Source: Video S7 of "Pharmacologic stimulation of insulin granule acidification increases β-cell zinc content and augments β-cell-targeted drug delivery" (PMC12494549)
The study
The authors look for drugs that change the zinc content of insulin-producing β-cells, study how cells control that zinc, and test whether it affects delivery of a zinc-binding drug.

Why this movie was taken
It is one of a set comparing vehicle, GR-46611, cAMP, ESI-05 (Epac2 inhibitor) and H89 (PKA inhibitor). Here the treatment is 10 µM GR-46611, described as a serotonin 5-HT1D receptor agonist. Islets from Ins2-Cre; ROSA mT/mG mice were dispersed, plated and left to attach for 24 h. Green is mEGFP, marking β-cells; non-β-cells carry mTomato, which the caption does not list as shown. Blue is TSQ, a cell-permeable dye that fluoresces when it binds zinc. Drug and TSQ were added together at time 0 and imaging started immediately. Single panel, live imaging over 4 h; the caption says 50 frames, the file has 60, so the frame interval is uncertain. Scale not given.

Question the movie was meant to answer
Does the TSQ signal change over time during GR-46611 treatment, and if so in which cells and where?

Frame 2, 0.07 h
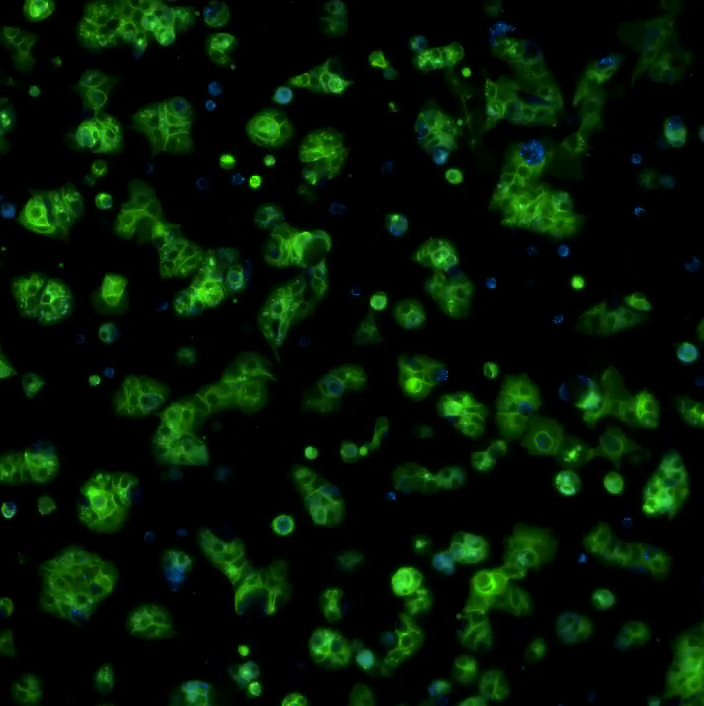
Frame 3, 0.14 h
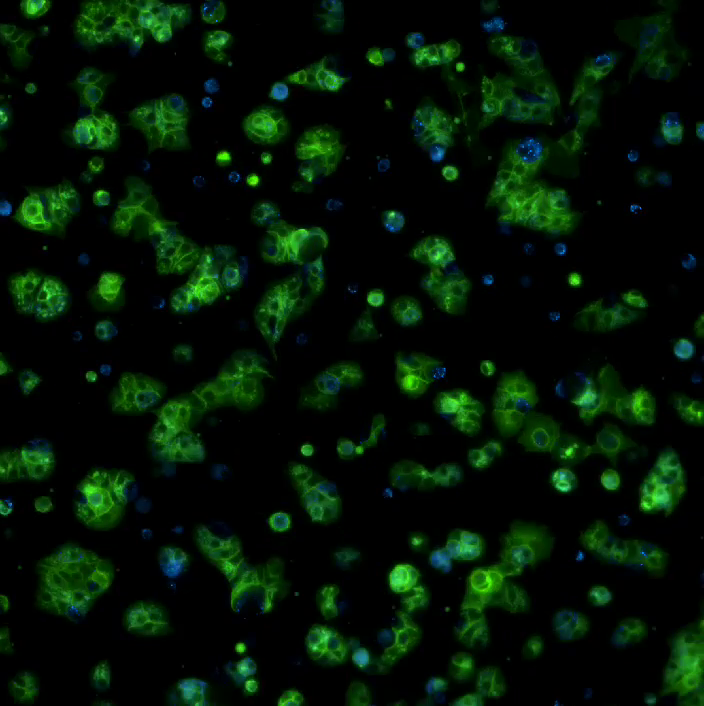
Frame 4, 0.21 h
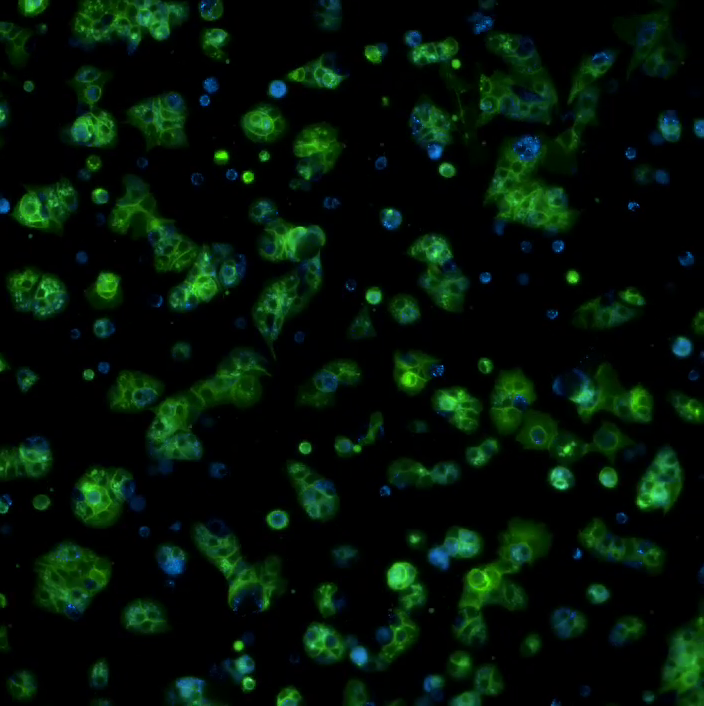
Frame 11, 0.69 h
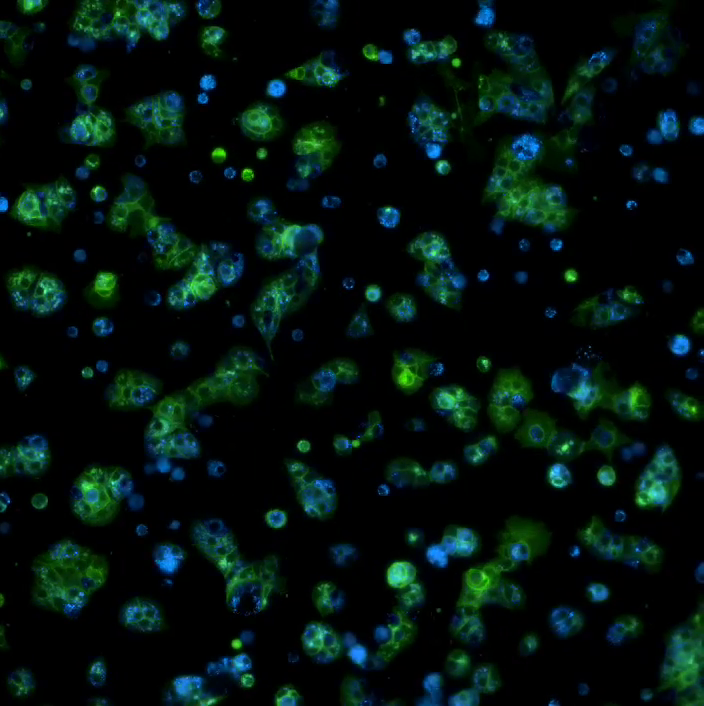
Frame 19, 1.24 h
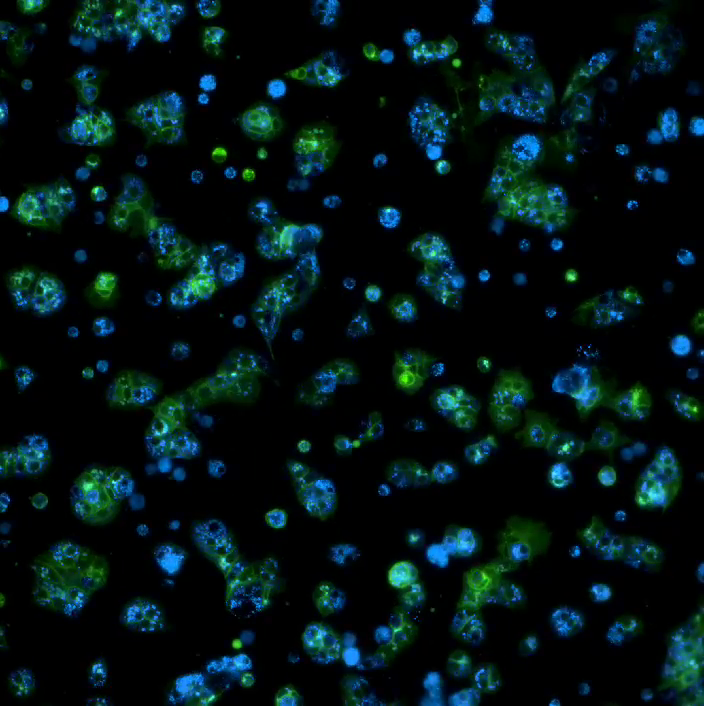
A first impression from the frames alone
Some unlabelled cells show discrete zinc puncta at the start, before most neighbouring β-cells do. Seen: these mEGFP-poor cells are already speckled at 0.07-0.28 h, while most adjoining β-cells are dim or diffusely filled and become strongly punctate only around 0.9-1.3 h. The speckled cell on the cluster later fills into a bright mass. Established: islet macrophages can take up β-cell granules, and lysosomes can hold zinc. Inference: some of these may be resident macrophages, or other non-β-cells, holding β-cell-derived zinc in lysosomes. If so, TSQ would report zinc transfer between cell types as well as β-cell zinc. Alternatives are α-cells, β-cells that escaped Cre recombination, or injured cells whose vesicles load faster. The notes describe the puncta but treat the two populations as following one trend.

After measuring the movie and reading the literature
Some unlabelled islet cells show zinc dots early
In one culture of dispersed mouse islets, one of two named cell bodies lacking the β-cell label clearly showed zinc-dye dots before its neighbours, but across the whole field unlabelled cells did not lead, and nothing measured here shows which cell type it is or that zinc passed from β-cells to macrophages.

The tests that would settle identity and mechanism are missing and cannot be run on these files: mTomato in S7, cell-type and lysosome stains, viability, and TSQ preloading. The test that could be run, puncta onset across the field, did not support a general lead of unlabelled cells.

What is there. One of the two named objects fits. The rounded, mEGFP-poor body on the upper-right cluster is dotted from the first frames: blue 49 at frame 1 and 80 at frame 3, against 6 and 13-21 nearby; β-cells reach comparable puncta contrast at about 0.9-1.2 h. It may be several cells, and its later 'bright mass' is partly clipping. The small upper-left cell brightens early but is less punctate than its labelled neighbour.

As a rule it fails in this movie. Segments with at least two dots number about 18/134 unlabelled v 54/576 labelled at frame 3, and 20/134 v 126/576 at frame 5; dot density is indistinguishable at frames 2-8, and β-cells lead by frame 20. For a lead, unlabelled segments have a longer bright tail and reach half of their own lower plateau sooner, a measure biased by saturation.

Other movies. Early-dotted unlabelled segments occur in 4 of 4, including vehicle, so GR-46611 is not needed. A density lead is clear at both early frames only in S1, and at frame 2 in S2; S5 and S6 show none or the reverse, and the share of dotted segments shows no clear lead in any. Where mTomato is visible, red cells are mixed and some early-dotted cells are green. My mask omits TSQ-free red cells, which may inflate the red values.

Explanation. Dye is added at time zero, so onset mixes dye entry with zinc content. Ordinary heterogeneity is likeliest: α/δ-cells with known granular zinc, unrecombined β-cells, or damaged cells and clumps. Which one is untested. Macrophages do take up insulin granules, but no macrophage, lysosome or transfer is seen here.

Source paper. It reports non-β TSQ uptake as class means, at about half the β-cell level, and α/δ zinc. Fig 4E shows no earlier non-β rise. It does not describe puncta onset per cell. Figs 3-5 and S5 were viewed; S9A and S3 only by caption, as no calls remain.

Verdict. An early-dotted unlabelled body is real; a class-wide lead is not shown; the macrophage reading is untested and improbable.

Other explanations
Probabilities are judgements for the large body only; remainder unassigned.
1. Injured cell or small clump on top: For, rounded, about 25 px wide, two dark holes, bright at frame 1, fills to saturation. Against, discrete dots at first. No viability test. 35%.
2. α/δ-cells with own granular zinc: For, some mTomato+ cells punctate early, known α-cell zinc. Against, size of the body; no glucagon test; S7 shows no mTomato. 30%.
3. β-cells lacking recombination: not excluded; 'neither' segments in S1/S2 (47 and 47) also half-rise early (frames 2.9 and 2.2), but the class depends on thresholds and includes mixed segments. 15%.
4. Macrophages holding β-cell granules or lysosomal zinc: For, islet macrophages contain intact granules (PMC5938291). Against, early dots also occur in green cells and detached round cells; no marker, no compartment label, transfer not observed. 7%.
5. Contrast and display: explains part of the population impression (ratio 0.95 by frame 5), not the raw blue difference at the large body.

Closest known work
Nearest opened: PMC12494549, the source: already reports non-β TSQ uptake over time as class means. Left as new: only that individual non-green cells can be punctate within minutes, shown for 1 of 2 named objects, cell type unknown.
PMC5938291 (opened): islet macrophages take up intact insulin granules; same proposed transfer, but by electron microscopy and T-cell assays, and my term search returned no zinc passage. Left as new: nothing, since transfer is not shown here.
PMC4571871 (opened): α-cells have ZnT8-dependent granular zinc (Zinpyr-4, about 50% lower in KO); no TSQ loading kinetics or comparison with β-cells.
PMC6177427, PMC4318799 (openings only): lysosomal or endo-lysosomal zinc in other cells.

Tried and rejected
First mask gave about twice the spot fraction in mEGFP-poor pixels, but required early TSQ brightness: circular, dropped. Replacement segments come from late TSQ, classed by early green or red; this omits TSQ-free cells and may inflate mTomato+ values. Results against a lead kept: S6 SD at frame 5 higher in mEGFP+ (6.4 v 4.2, p=0.00017); S6 half-rise not different (8.8 v 11.5, p=0.16); S5 half-rise earlier in mEGFP+ (2.1 v 3.1, p=2.9e-14, plateau taken before collapse); S2 SD at frame 5 equal (p=0.8). For a lead: S1 and S2 half-rise earlier in mTomato+ (3.2 v 4.8; 3.6 v 4.3). All a check. No correction for multiple tests. Isolated-cell ratios in S1, S2, S6 unusable (4-13 cells, or 6 green). Checks failed on code errors. S3, S4, S8-S10 not opened.

